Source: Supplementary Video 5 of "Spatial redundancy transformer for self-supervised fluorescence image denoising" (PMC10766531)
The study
The authors develop SRDTrans, a computational method that learns to remove noise from fluorescence recordings without clean reference images, and test it on single-molecule localization microscopy and two-photon calcium imaging.

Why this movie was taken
It applies the method to a slow recording of a large volume of living brain. The primary visual cortex of a head-fixed, unanaesthetised transgenic mouse (Rasgrf2-2A-dCre crossed with Ai148) was imaged about 150–350 µm below the dura. Neurons express the calcium sensor GCaMP6f (shown in green pseudo-colour, brighter when calcium rises). Each volume has 100 planes, 2 µm apart, about 500 × 500 × 200 µm, at 0.3 volumes per second for 30 min. The movie opens with a title card; in the 3D view, the raw data are on the left and the same volume processed with SRDTrans is on the right, rendered as maximum intensity projections. Axes are in µm, the scale bar is 50 µm, and a clock in seconds is printed. Other views between the first and last frames were not checked.

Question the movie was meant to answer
How do the neurons and their calcium signals appear, in space and over time, in the raw and the processed recordings?

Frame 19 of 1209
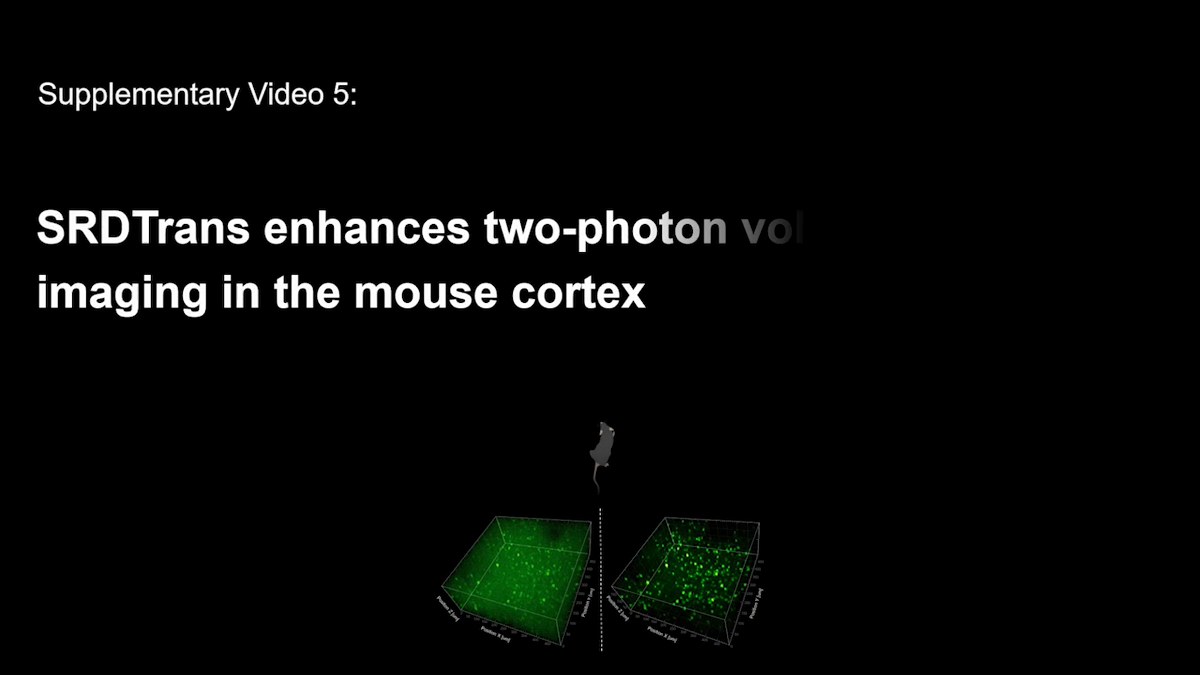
The system is the upper cortex of an awake mouse's primary visual area, where excitatory pyramidal neurons, mainly of layer 2/3, combine input from layer 4 and neighbouring cells and pass it to other cortical areas. In other work, the Rasgrf2 driver confines expression largely to these layer 2/3 cells, and Ai148 makes them produce abundant GCaMP6f. When a neuron fires, voltage-gated channels admit calcium, which binds the sensor's calmodulin domain and raises its fluorescence; pumps and exchangers then clear the calcium, typically within about a second after a brief burst. Each volume here takes about 3.3 s, so the recording can reveal which cells are active and sustained or repeated activity, but not individual spikes or their precise order.

The movie is still on its title card, so no activity over time can be read yet. Its small preview volumes already show scattered compact bright spots, most likely somata, with uneven GCaMP6f brightness, which could reflect differences in calcium, expression or depth. In the raw preview they sit in a diffuse haze, probably neuropil fluorescence mixed with detection noise; in the processed preview they stand apart on a dark background. That loss of haze is a processing difference, not quieter tissue.

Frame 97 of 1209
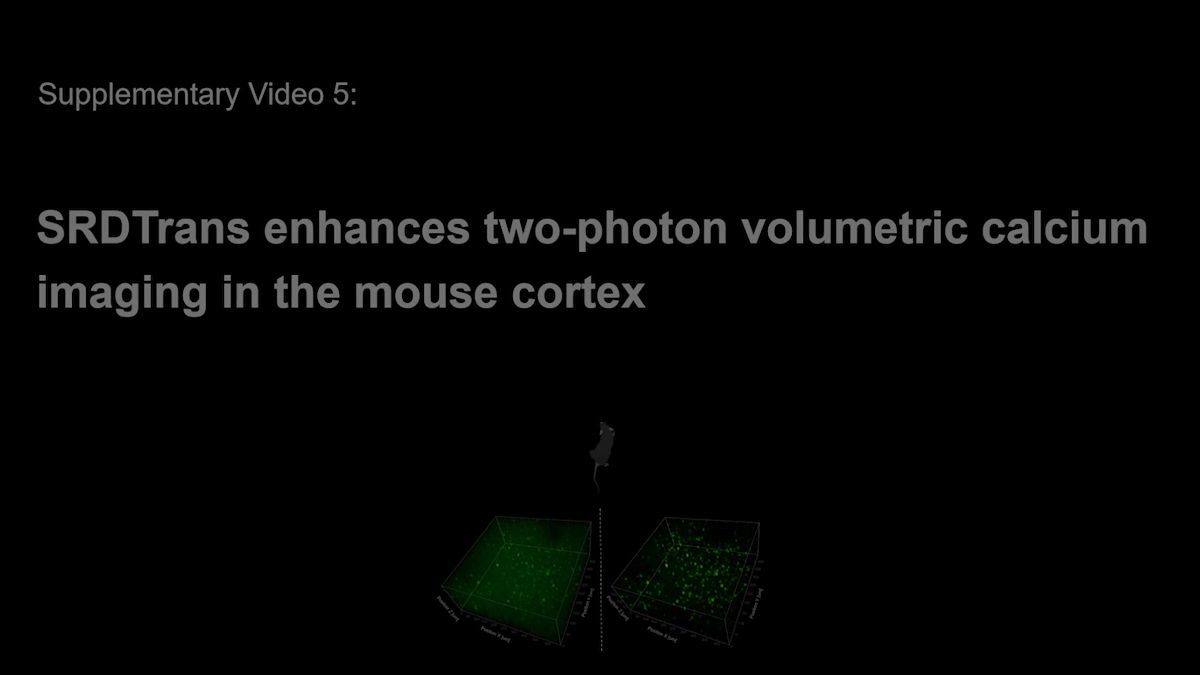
The neurons show no readable change in activity over this interval: the same somata keep the same positions and relative GCaMP6f brightness in both preview volumes, which behave as still pictures on the title card. Their dimming at the end is the card fading out, since the lettering and the mouse drawing darken with them, so it does not report calcium being cleared or neurons falling silent.

A real fall in calcium would look different. Each cell extrudes calcium on its own schedule after its own firing, so somata should dim individually while the neighbouring cells and the printed axes stay unchanged. A shared drop in cortical drive could lower many cells together, but it could not darken the text. Whether these layer 2/3 cells fire sparsely, repeatedly or in groups therefore remains open until the timed recording begins.

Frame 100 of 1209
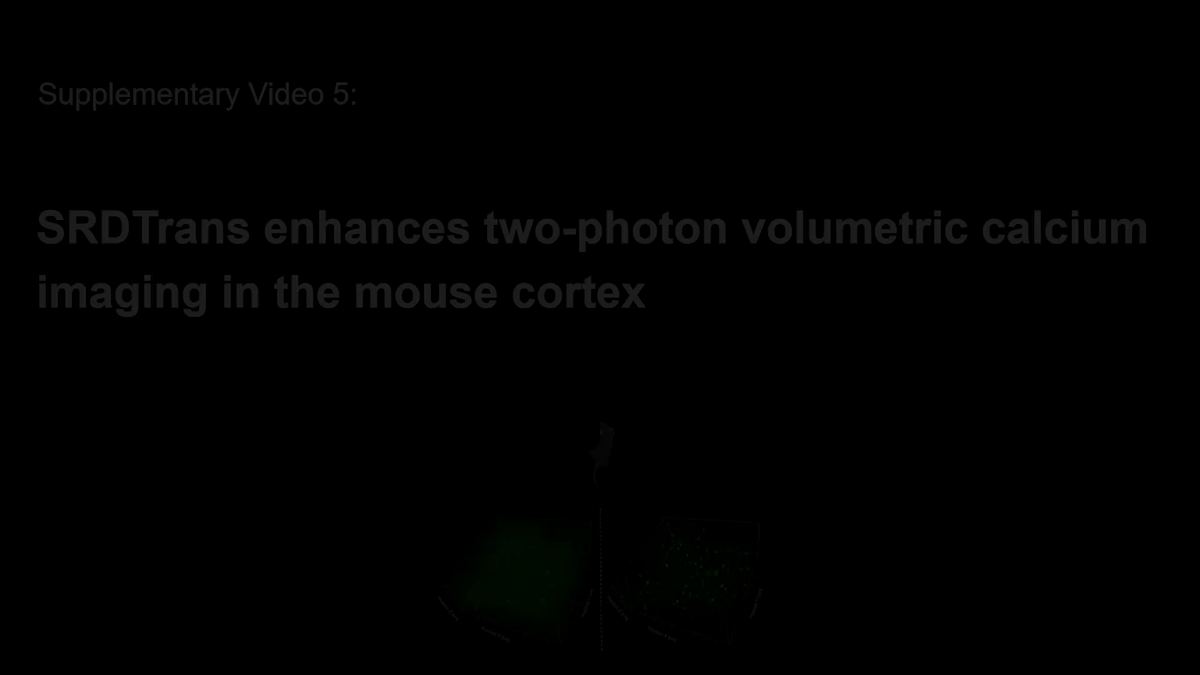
The neurons still show no readable change in calcium: the title card has almost faded to black, and the somata in the still preview volumes darken in step with the lettering, so GCaMP6f reports nothing new about firing here. In the processed preview the scattered somata remain separate even at this low brightness, whereas in the raw preview most sink into the diffuse haze. The faintest cells disappear first because the display is losing contrast, not because they have stopped firing.

When the timed recording starts, a cell's resting brightness will say little by itself, since sensor abundance, depth and baseline calcium all contribute. The useful evidence will be a soma that brightens and dims relative to its own baseline while its neighbours hold steady.

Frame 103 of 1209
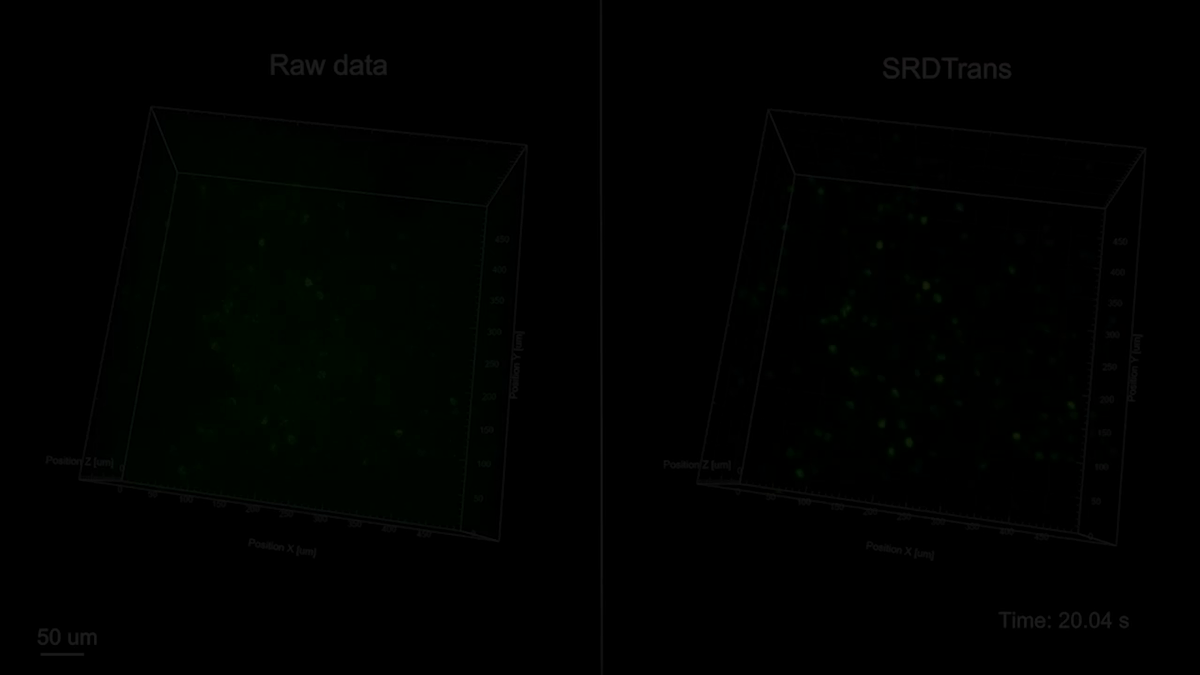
The layer 2/3 population now appears in its first timed volume, at 20.04 s, but one volume cannot show which cells are firing. Its appearance is a cut from the title card to a view still fading in, not a wave of calcium entry. In the processed view, several dozen compact somata stand out, scattered singly or in small groups, with dark gaps between them.

That is few for this tissue: by typical mouse cortical densities, a block this size should hold several thousand neurons. Most are probably present but dim, because GCaMP6f is weakly fluorescent at resting calcium and layer 2/3 pyramidal cells usually fire sparsely. Incomplete induction of the drug-stabilised dCre could also leave many cells without sensor, and the fade-in hides weak ones. In the raw view, several of the same somata show through a haze strongest near the centre, probably summed neuropil signal and noise.

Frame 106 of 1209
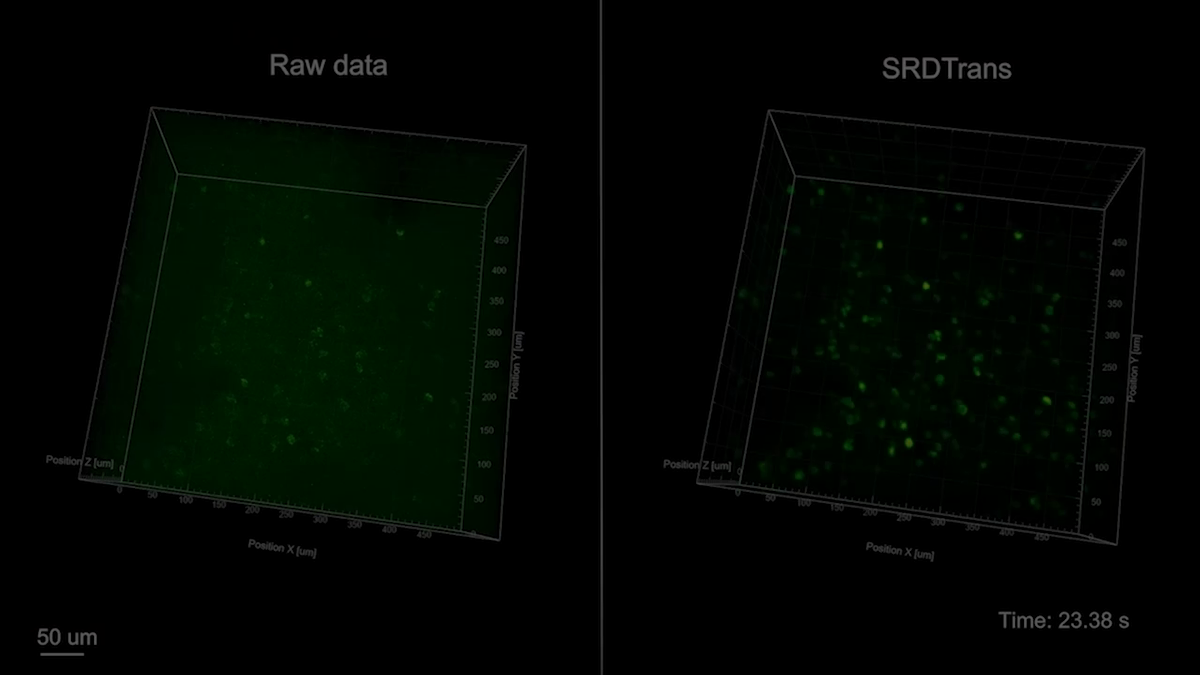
Individual layer 2/3 neurons are now changing calcium independently, in the single volume step from 20.04 to 23.38 s. A few somata that were inconspicuous now rank among the brightest in both raw and processed views. Another, among the brightest before, has become faint even though the whole display is still fading in. Several neighbours stay prominent. A fade would lift all cells together, so this reshuffling most likely reports cell-by-cell firing: calcium entry loads GCaMP6f in some neurons while extrusion empties it in others, fitting sparse, asynchronous activity. Compression of the very dim earlier frame leaves the size of each rise uncertain.

Cells that stay bright could be firing repeatedly or simply carry more sensor. The many additional faint somata are mostly revealed by the fade-in, not newly active. The raw haze now looks fairly even, so its earlier central peak was probably exaggerated by brightening a compressed, dim frame.

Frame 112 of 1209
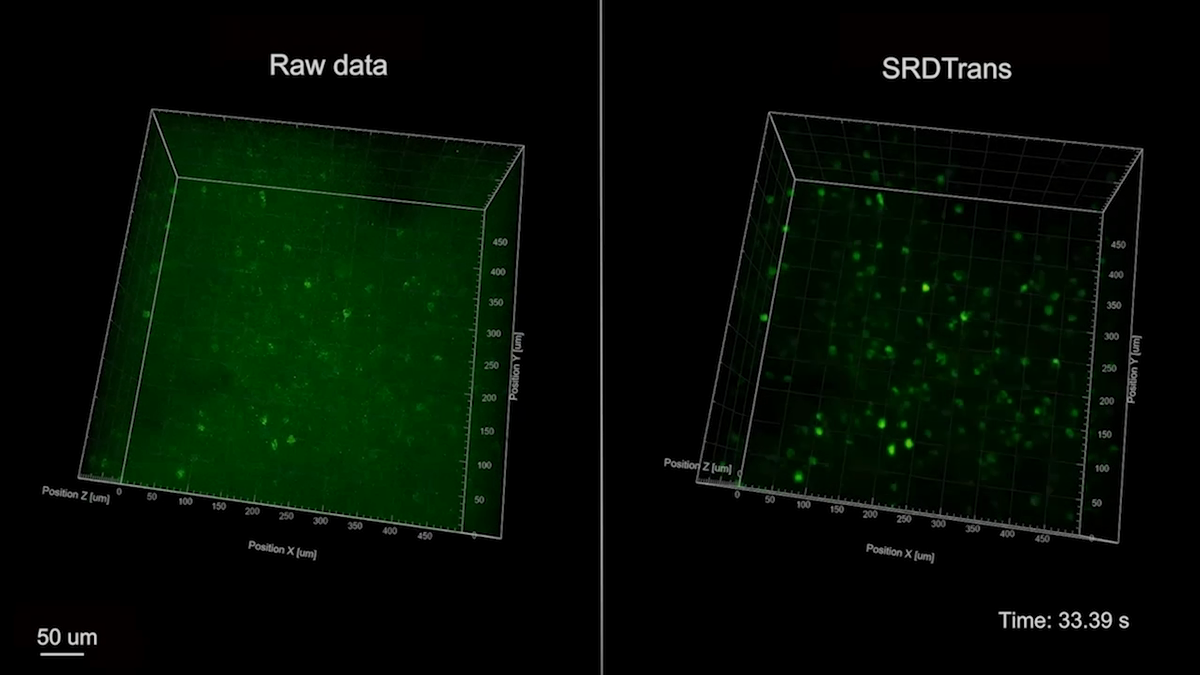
Layer 2/3 neurons keep exchanging active roles, and at least one appears to fire in separate episodes. A soma in the upper middle of the imaged area, prominent at 23.38 s, is faint at 30.05 s and bright again at 33.39 s in both views. Its GCaMP6f probably lost calcium and was reloaded by a new burst. A nearby cell peaks only at 30.05 s, while another becomes prominent only at 33.39 s. One soma in a small cluster stays bright at all three times, so it may be firing repeatedly or simply hold more sensor.

More somata stand out at 30.05 s than at 33.39 s, although the display is dimmer then. This suggests a brief, broader rise in activity, perhaps from shared visual input or arousal, neither of which is shown. The brighter raw haze mainly follows the fade-in. Some raw somata look like rings or crescents, consistent with GCaMP6f being largely excluded from the nucleus.

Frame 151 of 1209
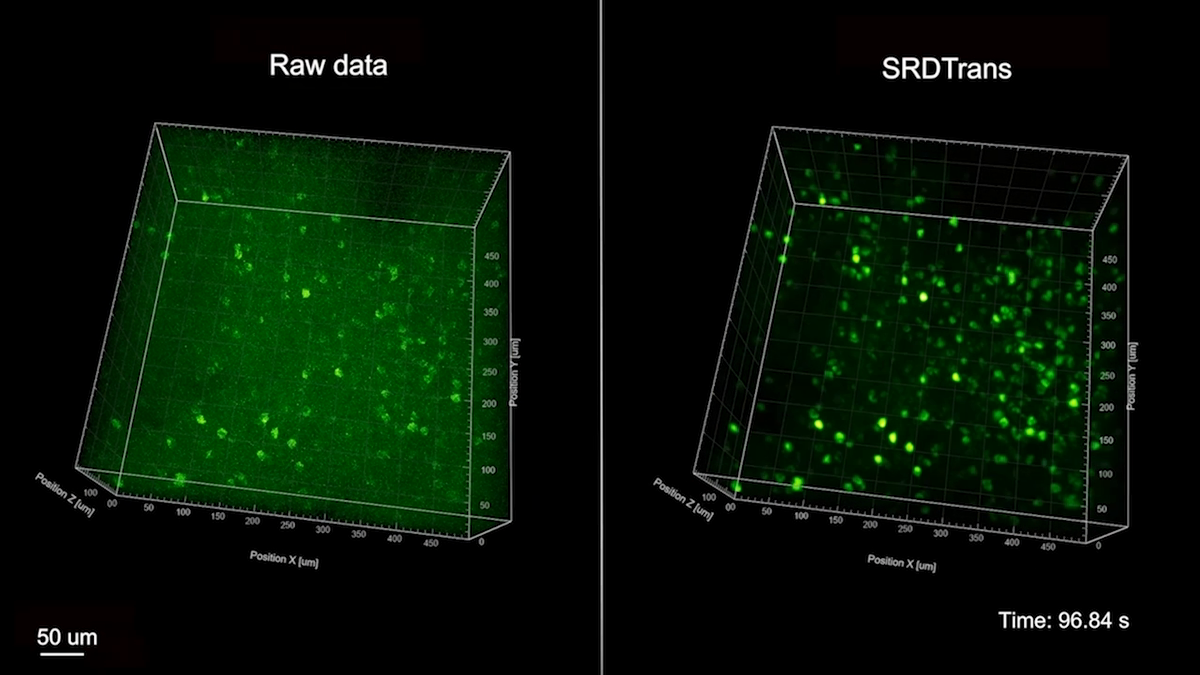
Layer 2/3 neurons now rise and fall together as well as individually, ending in the broadest recruitment so far. Many somata are active at 43.41 s, few at 53.43 s, more at 63.45 s, few again at 76.81 s, then many at 86.83 s and far more at 96.84 s, especially toward high X. The raw view changes with them while the axes and lettering hold steady, so neither the denoising nor a display fade explains it.

Shared drive probably comes and goes, perhaps from visual input, arousal or running, letting pumps clear calcium between episodes. The high-X bias could reflect retinotopically local input or uneven sensor expression.

Cells still differ within this shared swing: in the small cluster at low Y, one soma outshines its neighbours at 53.43 s and another at 76.81 s. The earlier picture of mainly asynchronous firing was therefore incomplete. Sampled this coarsely, the swings cannot be called a rhythm.

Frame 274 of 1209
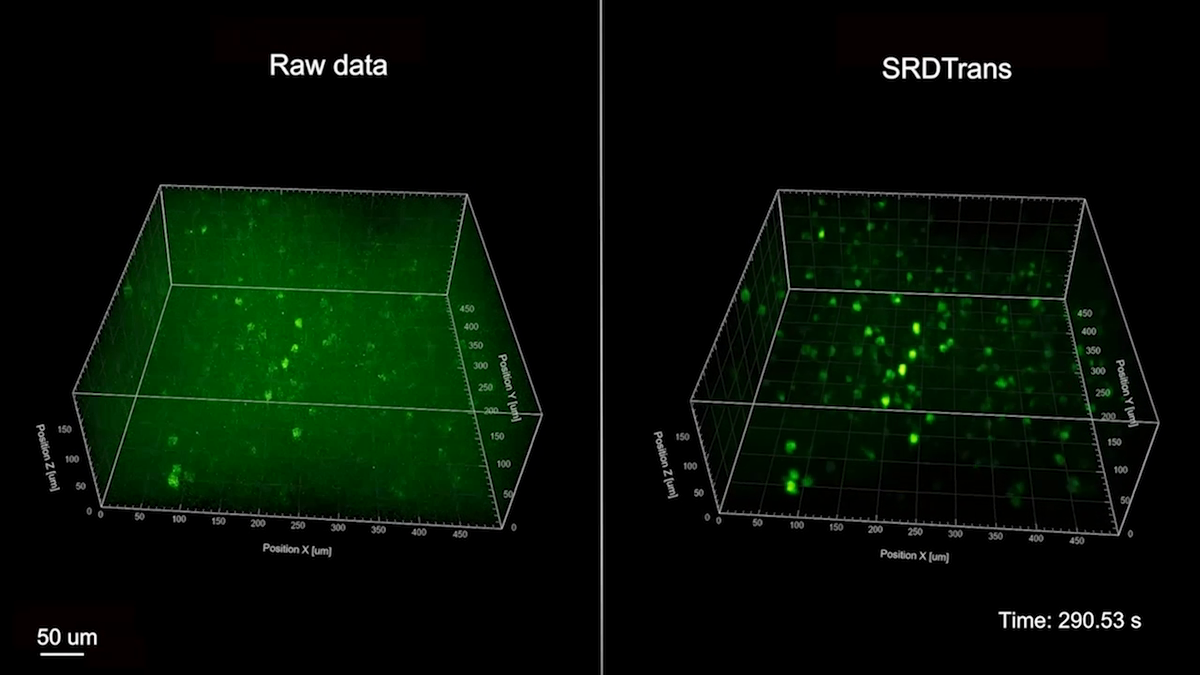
The layer 2/3 population swings repeatedly between broad recruitment and near-quiet, and different cells lead each time. Activity thins after about 107 s, partly returns at 134 s and sinks to the deepest lull of this interval at 150–154 s. It then recovers over about 20 s, stays broad from roughly 174 to 234 s and is fullest at 234 s. A lull at 257 s gives way within 10 s to a brief broad re-firing at 267 s, which has collapsed by 277 s. The raw view follows the same course, and the slow tilt of the view could not empty and refill it. Recruitment can therefore be sustained for a minute or last only a few volumes, so shared drive probably changes on both scales.

From 277 to 290.53 s a small subset holds most of the calcium. A few mid-X somata dominate, and the low-X, low-Y cluster joins them at 290.53 s; it was bright at 223.74 and 267 s and dim at 257 s. The mid-X cells may share input, but their apparent line could come from projecting different depths together.

The high-X bias at 96.84 s did not persist, so fixed sensor expression alone cannot explain it; changing input, or arousal acting on different subsets, is more likely.

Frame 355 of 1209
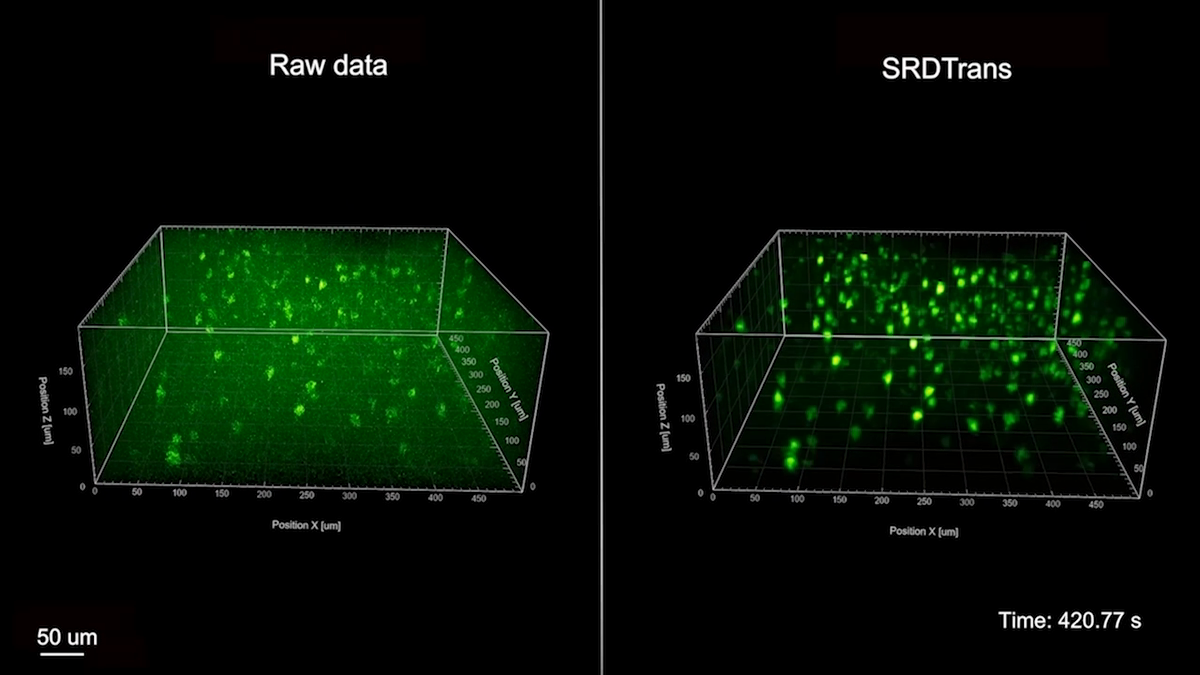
The layer 2/3 population passes out of a lull into three separate broad recruitments rather than one slow build-up. By 310.57 s most of the mid-X somata that led at 290.53 s have faded, leaving a few bright cells. A brief rise at 324 s reaches into high X; many more cells load GCaMP6f by 344 s, then thin out by 357 s. A second recruitment peaks at 381 s and drains to a deep lull at about 411 s, yet at 420.77 s, only 10 s later, activity is broad again. Raw data show the same swings. The lower viewing angle crowds distant cells together, but it would not make individual somata brighten and dim in turn.

Recruitment within two or three volumes points to shared drive that switches quickly, perhaps arousal or visual input, while local inputs decide which cells lead.

The low-X, low-Y cluster follows these swings: it is bright at 347 and 381 s, almost dark at 411 s and bright again at 420.77 s, so its calcium is cleared and reloaded. In contrast, a low-Y soma near X 250 µm stays prominent through the lulls at 310.57 and 411 s, suggesting frequent firing, high sensor content or raised resting calcium.

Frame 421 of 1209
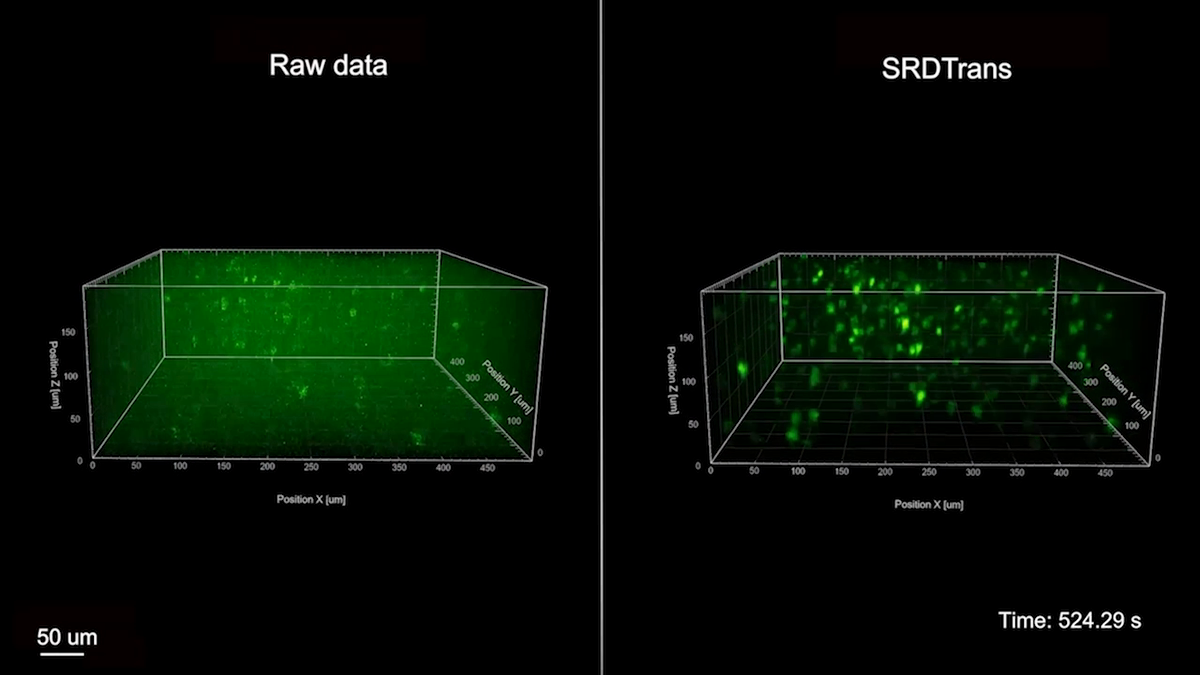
The layer 2/3 population falls out of the broad recruitment seen at 420.77 s, surges again to a peak near 478 s and has quieted by 488–491 s. It re-fires broadly at 514–521 s, and at 524.29 s that recruitment is already decaying, leaving a mid-X subset still loaded with calcium. Raw data show the same episodes; late in this interval the raw view runs about one volume ahead, which is why its final volume looks emptier. GCaMP6f normally dims within seconds of a burst, so lulls of 20 s or more probably reflect weak cortical drive rather than slow calcium extrusion.

Not every cell follows the majority. A low-Y soma near X 300 µm is bright from 437 to 458 s while most cells are quiet, dims as the surge builds, joins its peak at 478 s and is bright again by about 508 s in the next lull. It probably has partly different tuning or local input. The low-X, low-Y cluster is strong in both surges, fades at 488–491 s and is weakening again by 524.29 s.

The low-Y soma near X 250 µm is faint from 434 to 444 s and bright again later, so high sensor content alone cannot explain its earlier prominence.

